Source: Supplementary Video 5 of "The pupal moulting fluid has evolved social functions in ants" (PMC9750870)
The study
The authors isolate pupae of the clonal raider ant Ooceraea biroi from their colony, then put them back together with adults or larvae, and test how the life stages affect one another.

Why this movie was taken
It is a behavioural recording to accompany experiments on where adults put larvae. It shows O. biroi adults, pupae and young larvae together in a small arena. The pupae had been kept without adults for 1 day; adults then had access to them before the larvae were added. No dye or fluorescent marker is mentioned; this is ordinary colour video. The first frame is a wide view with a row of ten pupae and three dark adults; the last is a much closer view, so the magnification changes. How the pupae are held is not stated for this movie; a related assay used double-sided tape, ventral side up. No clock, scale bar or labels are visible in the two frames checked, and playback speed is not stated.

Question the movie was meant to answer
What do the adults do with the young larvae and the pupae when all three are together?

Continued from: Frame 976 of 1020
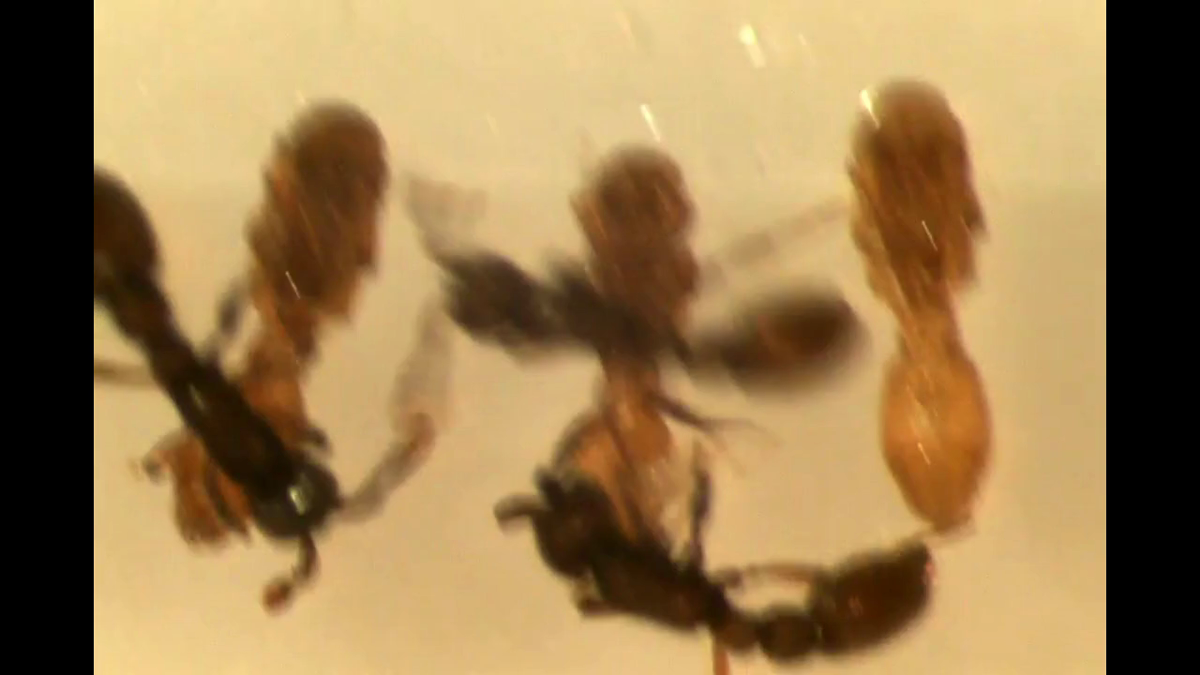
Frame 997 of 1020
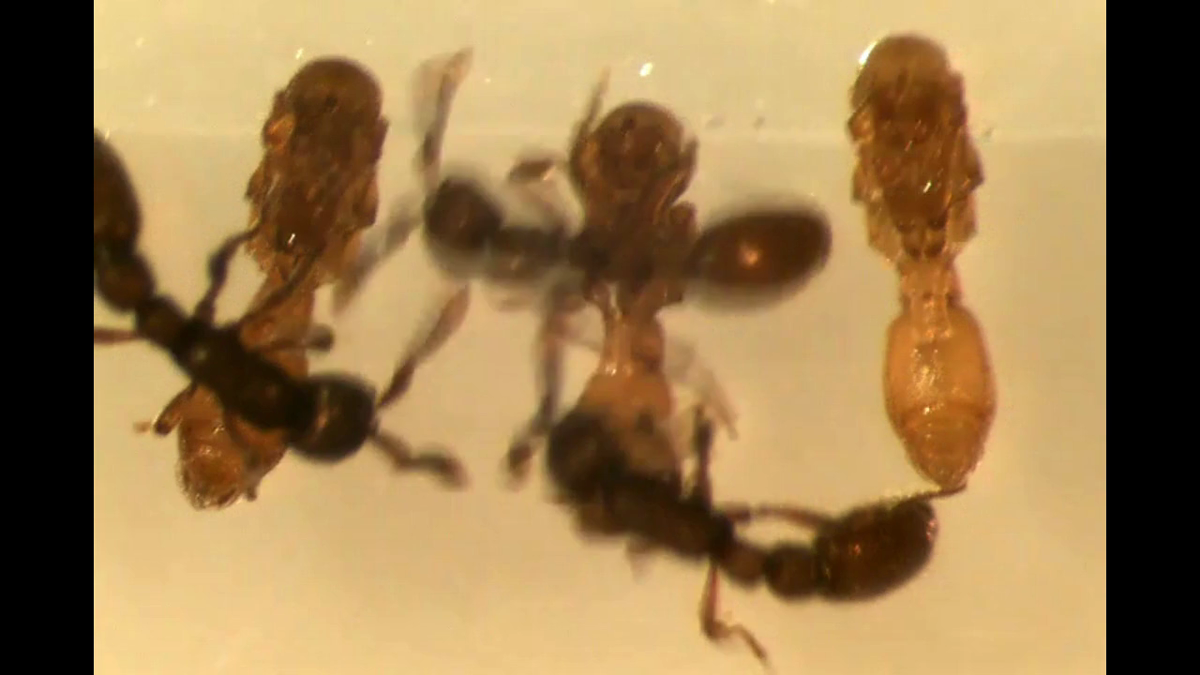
The larva lies on the third pupa with no worker gripping it, so it has been left there. Sharper views show its translucent, segmented body running from the middle of the pupal gaster past the flank, while the floor worker's head sits at the opposite margin with bare cuticle between them. The larva barely shifts while uncovered, as expected of a legless animal resting where it was put. Late on, the floor worker moves its head up toward it and a dark appendage crosses its inner end, so the worker may be checking or adjusting it.

The carrier lifts its hind leg off the fourth pupa and stays astride the third. Its antenna overlaps its nestmate's only briefly before they part, supporting short antennation over sustained interaction. The nestmate then eases its head aside, baring the second pupa's gaster tip with no larva there. Feeding and fluid remain unseen.

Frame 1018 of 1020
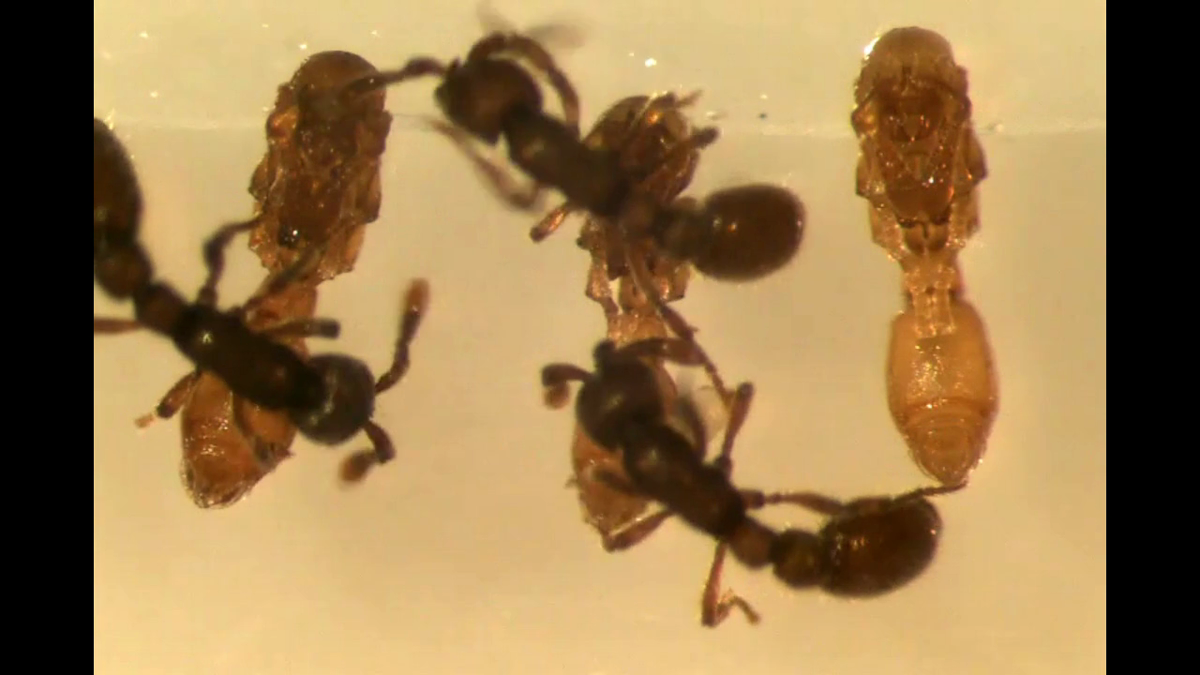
The larva appears to have been left on the third pupa, while the adults go back to sampling around it. The floor worker climbs farther onto the gaster, moving its head toward the waist early in the interval and then holding there with antennae flexed. Pale, translucent material consistent with the larva remains along the flank beside the back of this worker's head, away from its mandibles. So it is not gripping the larva, and its advance now looks more like pupal inspection than adjustment of the larva.

The carrier, still astride the third pupa, swings its head away from its nestmate and toward the second pupa's head, where one antenna ends in apparent contact. It is probably surveying a neighbouring pupa and holds no visible load. The worker on the second pupa mainly sweeps its antennae.

The movie therefore supports workers tending pupae and one worker carrying a larva to a pupa and leaving it there. The opening of its jaws was hidden beneath its head, and pickup, drinking and larval feeding were never seen, so a nutritional purpose rests on other work.

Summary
Blind *O. biroi* workers [PMC8244912] find brood by smell and touch, and nearly immobile larvae depend on workers to move them [PMC13692247]. In other work, late pupae secrete a fluid that adults drink and young larvae can feed on. Playback speed is unknown, so times are frame numbers. At frame 1 two workers stood on pupae while larvae lay on open floor; the third left the larvae and joined the pupae by frame 259. No larva moved through frame 448. After an unknown gap, the closer view opens at 451 with one worker already holding a small pale body, very probably a larva, at its jaws. It carried this up the third pupa and off past its head, then back to the gaster (466–595). From about 690 to 850 a pale, speckled body stayed against its head as it worked over that gaster. At about 885–905 the head withdrew and the larva stayed behind, lying across the lower gaster. It remained through 997, ungripped, and probably to 1018, while workers resumed sampling. Pickup, the opening of the jaws, drinking and larval feeding were not seen.

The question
The movie answers it partly. Workers spend most of their visible time inspecting pupae (frames 259–448 and 451–1018), and one worker carries a young larva to a pupa and leaves it on the gaster. The evidence is the load at its jaws from 451, a pale body that moves with its head afterwards, and a segmented larva that stays put when the worker departs (903–943) and is separated by bare cuticle from the nearest worker's head later (981–989). The body is hidden under the carrier's head around 850–880, so the chain is not fully continuous. One larva on one pupa cannot show a general preference, and the cut after 448 hides the pickup. The movie does not show why placement happens.

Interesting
First, the carrier did not drop its larva at first contact: it toured the third pupa and passed over the gaster repeatedly before leaving the larva there (466–905). It may have been choosing a site by odour or fluid, or only finding footing near a nestmate. In the study's companion recording of isolated pupae, droplets hang from the gaster tip; none is visible here. Confidence is low, with one larva. Mapping many placements, with fluid removed or applied to other body regions, would test this.

Second, attention was uneven: in the close view workers concentrated on the second and third pupae, while the fifth and sixth went unvisited whenever in view. Pupae may differ in secretion, or nestmates and the larva may draw workers. I am moderately sure of the pattern, but the camera followed the activity. Whole-row tracking with fluid measured per pupa and positions shuffled would separate these.

Third, a second worker came to the third pupa while the carrier was there and stayed from about 540 to the end, sometimes touching the placed larva with a leg. It could be drawn by the pupa, the larva or the nestmate, and may help settle the larva. Confidence is low. Comparing single workers with pairs, with and without a larva, using pupae of matched secretion, would test this.

